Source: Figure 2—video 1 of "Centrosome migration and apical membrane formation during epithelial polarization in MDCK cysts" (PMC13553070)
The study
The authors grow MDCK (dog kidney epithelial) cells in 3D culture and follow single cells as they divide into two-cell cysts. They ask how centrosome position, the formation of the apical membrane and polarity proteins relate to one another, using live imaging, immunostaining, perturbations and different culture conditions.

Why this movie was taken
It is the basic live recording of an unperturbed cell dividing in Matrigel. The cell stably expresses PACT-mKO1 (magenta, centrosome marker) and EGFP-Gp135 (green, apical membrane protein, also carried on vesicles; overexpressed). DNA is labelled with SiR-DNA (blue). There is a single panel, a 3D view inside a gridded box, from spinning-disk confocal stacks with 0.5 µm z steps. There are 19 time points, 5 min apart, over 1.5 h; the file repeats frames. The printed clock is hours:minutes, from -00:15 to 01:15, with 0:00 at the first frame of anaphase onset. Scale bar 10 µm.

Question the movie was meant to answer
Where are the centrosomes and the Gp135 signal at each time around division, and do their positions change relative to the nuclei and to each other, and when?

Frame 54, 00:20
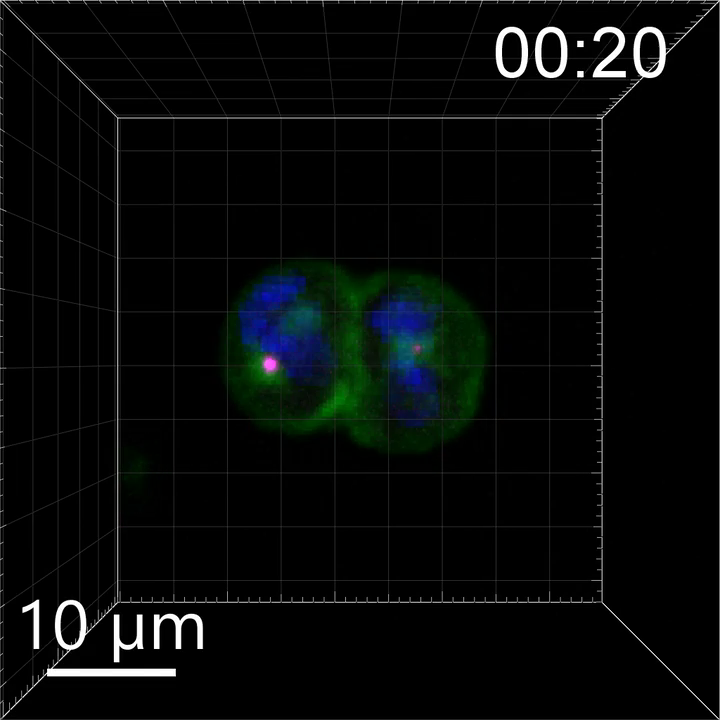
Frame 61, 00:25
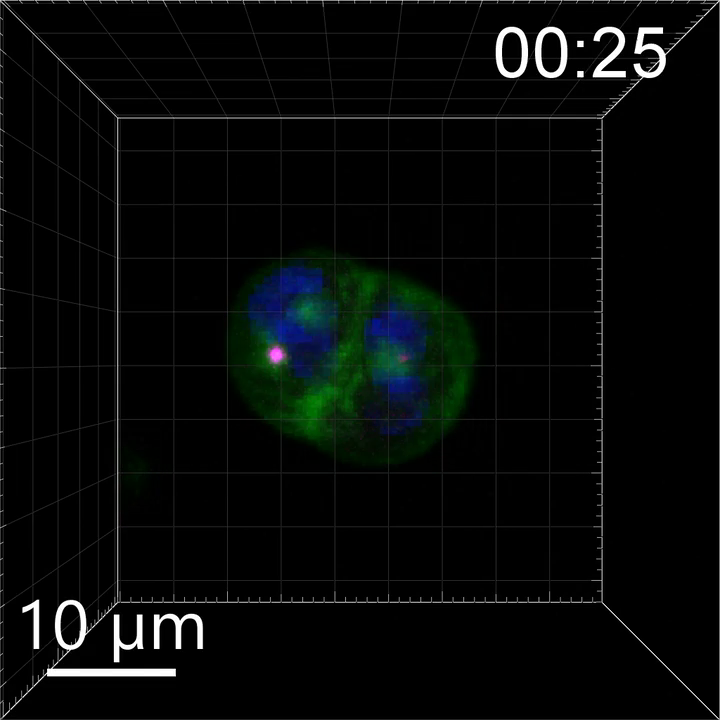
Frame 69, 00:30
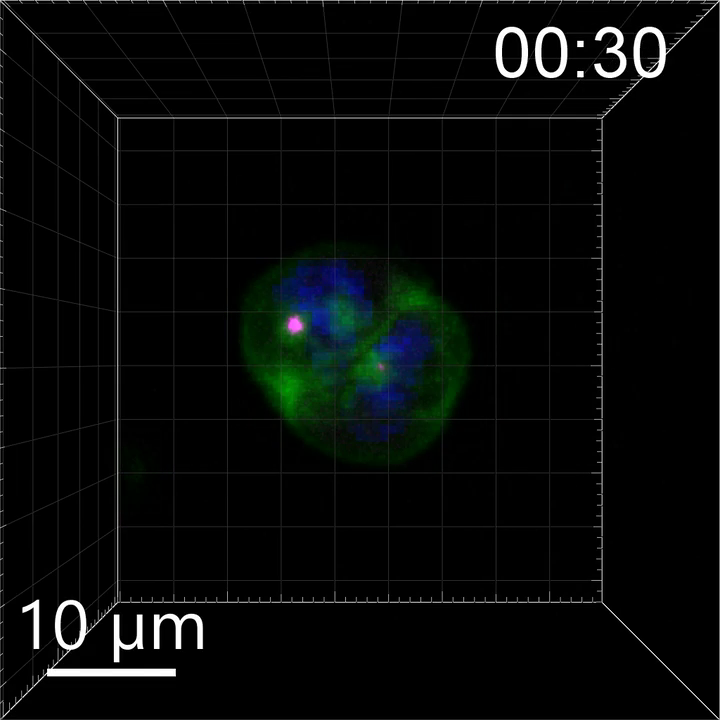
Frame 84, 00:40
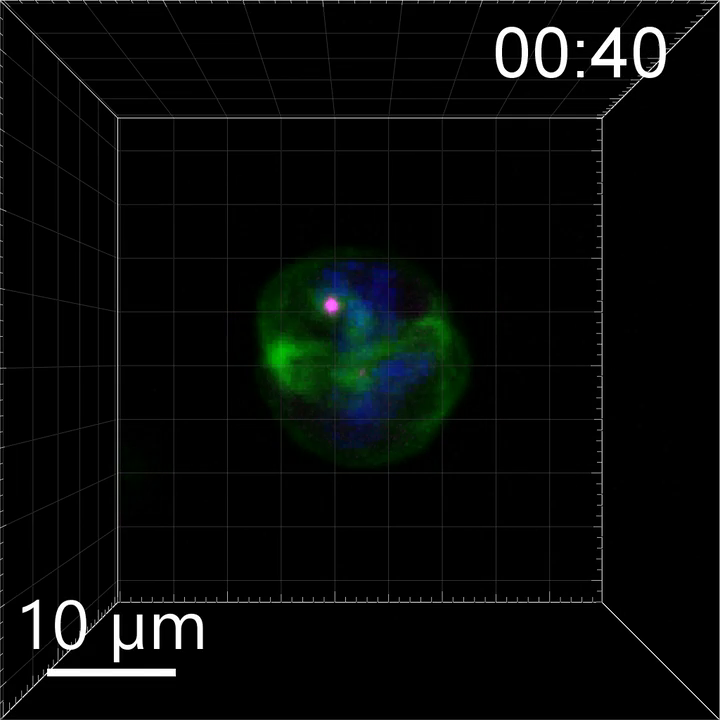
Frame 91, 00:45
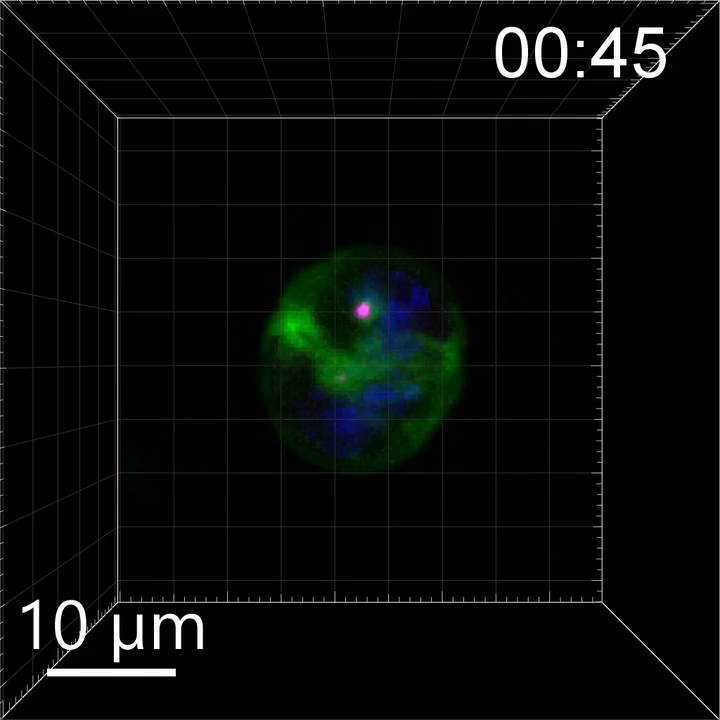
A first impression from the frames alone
One contact edge is Gp135-rich from 00:20, and the final patch forms at that same edge. Frames: Gp135 is brightest at one end of the contact by 00:20. That end can be followed through the turn (00:25-01:00), and the compact patch appears a few micrometres inside it by 01:10-01:15. The notes treat the early edge peak and the late patch mostly as separate events, but they look like one co-rotating site. Inference: the apical site may be marked eccentrically within about 20 min of anaphase onset, before the brighter centrosome reorients, and then shift inward. The mark could come from the midbody remnant, off-axis furrow closure or a membrane fold. Tilt of the rim toward the viewer could mimic the inward shift.

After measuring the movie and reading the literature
Early edge spot and later patch look separate
In one dividing kidney-cell pair, an apical protein gathers early at one edge of the new contact and turns with the pair, but the patch seen at the end brightens at a second spot about 4–6 µm away, while the edge spot loses its separate peak; whether edge material joins the patch is untested.

Two limits come first. This is one doublet seen as a 2D rendering, so 3D position and transfer of material cannot be tested. And some measurements favour the first reader.

When a single MDCK cell divides in Matrigel, Gp135 must gather where the two daughters will build a lumen. The reader proposed that this place is marked at one contact edge by 20 min after anaphase onset, turns with the pair, then slides inward.

The edge signal is real in this cell. At 0:15 that end does not lead; from 0:20 to 1:05 it leads in 8 of 8 distinct images, 1.3-2.2 times the opposite end. It turns about 180 degrees with the doublet, 48-64 degrees from the bright centrosome.

The patch is not clearly that same spot. A second green spot sits within about 1 µm, in projection, of the dim centrosome. From 0:40 to 1:00 it stays about 40% of the way along the contact (positions) and brightens from 99 to 140 while the edge peak is still 169. At 1:05 both are visible and the inner is brighter; afterwards only the inner is resolved (215 at 1:15). Saddles separate them in 5 of 5 images at every smoothing.

Against a clean separation: a third peak lies between them at 0:50; at 1:05 the inner spot steps towards the edge, away from the dim centrosome; from then on it shares the edge's direction from the doublet centre; and the gap between the spots fills in. Merging of edge Gp135 into the patch is therefore open.

Other movies are split. The p53-knockout patch forms mid-contact where centrosome clouds meet, though I did not measure its edges before 0:40. The centrosome-depleted doublet shows an apparently continuous off-centre contact signal, favouring the reader. None of five shows the full sequence.

The source text describes centrosome-borne vesicles fusing at the middle membrane and a centrosome-unrelated patch, seen only on overexpression, that joins the apical site. Its line-scan reads the middle of the inter-nuclear line. No figure could be opened. The nearest other paper, PMC13547361, reports junctional puncta at the contact periphery that coalesce centrally; what is left is a one-sided, live Gp135 case.

I put two spots, with the patch growing from the inner one, at about 60%, and a single inward-moving site at about 20%. Cause, including midbody or furrow asymmetry, is untested. Raw stacks, several doublets, endogenous Gp135 and a midbody marker would decide.

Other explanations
1. One apical site marked at the edge by 0:20 that shifts inward (about 20%). For: third peak at 0:50, matching angle after 1:05, rising saddle, apparently continuous eccentric site in centrinone. Against: the inner spot exists from 0:40 at a steady contact position and is brighter than a still-resolved edge peak at 1:05; between 1:00 and 1:05 it is the inner peak that moves, not the edge peak (rim distance 1.5 to 1.6 µm).
2. Tilt of the contact edge toward the viewer as the full account (about 10%). For: the contact opens out at 0:45-0:50, and tilt could superpose the spots between 1:05 and 1:10. Against: tilting one spot cannot give two maxima in five images. Not testable without stacks.
3. Membrane overlap at the rim. It may explain bright ends (opposite end 65-97), but not alone the 1.5-2.2-fold one-sided excess through the turn.
4. Midbody remnant or off-axis furrow at the edge: untested, no marker; no obvious one-sidedness in the view at 0:10.
5. Overexpression: the authors report a centrosome-unrelated Gp135 patch only on overexpression. It may be this cell's separate perinuclear spot or the edge spot; I cannot tell which.

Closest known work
Nearest, PMC13547361 (opened, passages): in early two-cell MDCK doublets PatJ, Pals1 and ZO-1 form two puncta at the periphery of the contact, later coalescing centrally at the AMIS. Same: edge signal before a more central apical site. Differs: junction/VMZ proteins, two ends, fixed stages 16-24 h. Left as new here: one-sided Gp135 at the edge within 20 min of anaphase, followed live through a turn, in one overexpressing doublet.
PMC13553070 (source, opened): centrosome-borne Gp135 plus a centrosome-unrelated patch that goes to or fuses at the AMIS. Differs: no edge location, asymmetry or co-rotation stated in the text read.
PMC4822036 (opened, passages): live GFP-PODXL from surface to vesicles to AMIS at first division; no edge peak in passages read.
PMC5715026 (opened, passages): IFT88 loss gives asymmetric furrowing and laterally misplaced lumen sites; a perturbation with actin readout.
PMC4976216 (opened, passages): cingulin at the midbody, then AMIS.
PMC11609601 (opened, passages): inverted doublets, gp135 at the ECM-facing surface, then vesicles to the contact.
PMC9753465 and PMC5117205: seen in searches, not opened.

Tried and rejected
Contact tracing was unreliable for absolute position: end points were set by eye and its path missed the bright spot at 0:20. Replaced by local maxima measured from the outline and centrosomes and a two-peak test at four smoothings. Rim-belt maxima at 1:10-1:15 (130, 159) do not separate edge from patch skirt, so I did not use them for fading, but they are reported as against it. Interior bright area includes centrosome clouds. Centrosome detection in the centrinone movie found only noise and was ignored. Saturation and repeated frames do not explain the result. A search on doublet rotation with an eccentric patch gave no direct match.

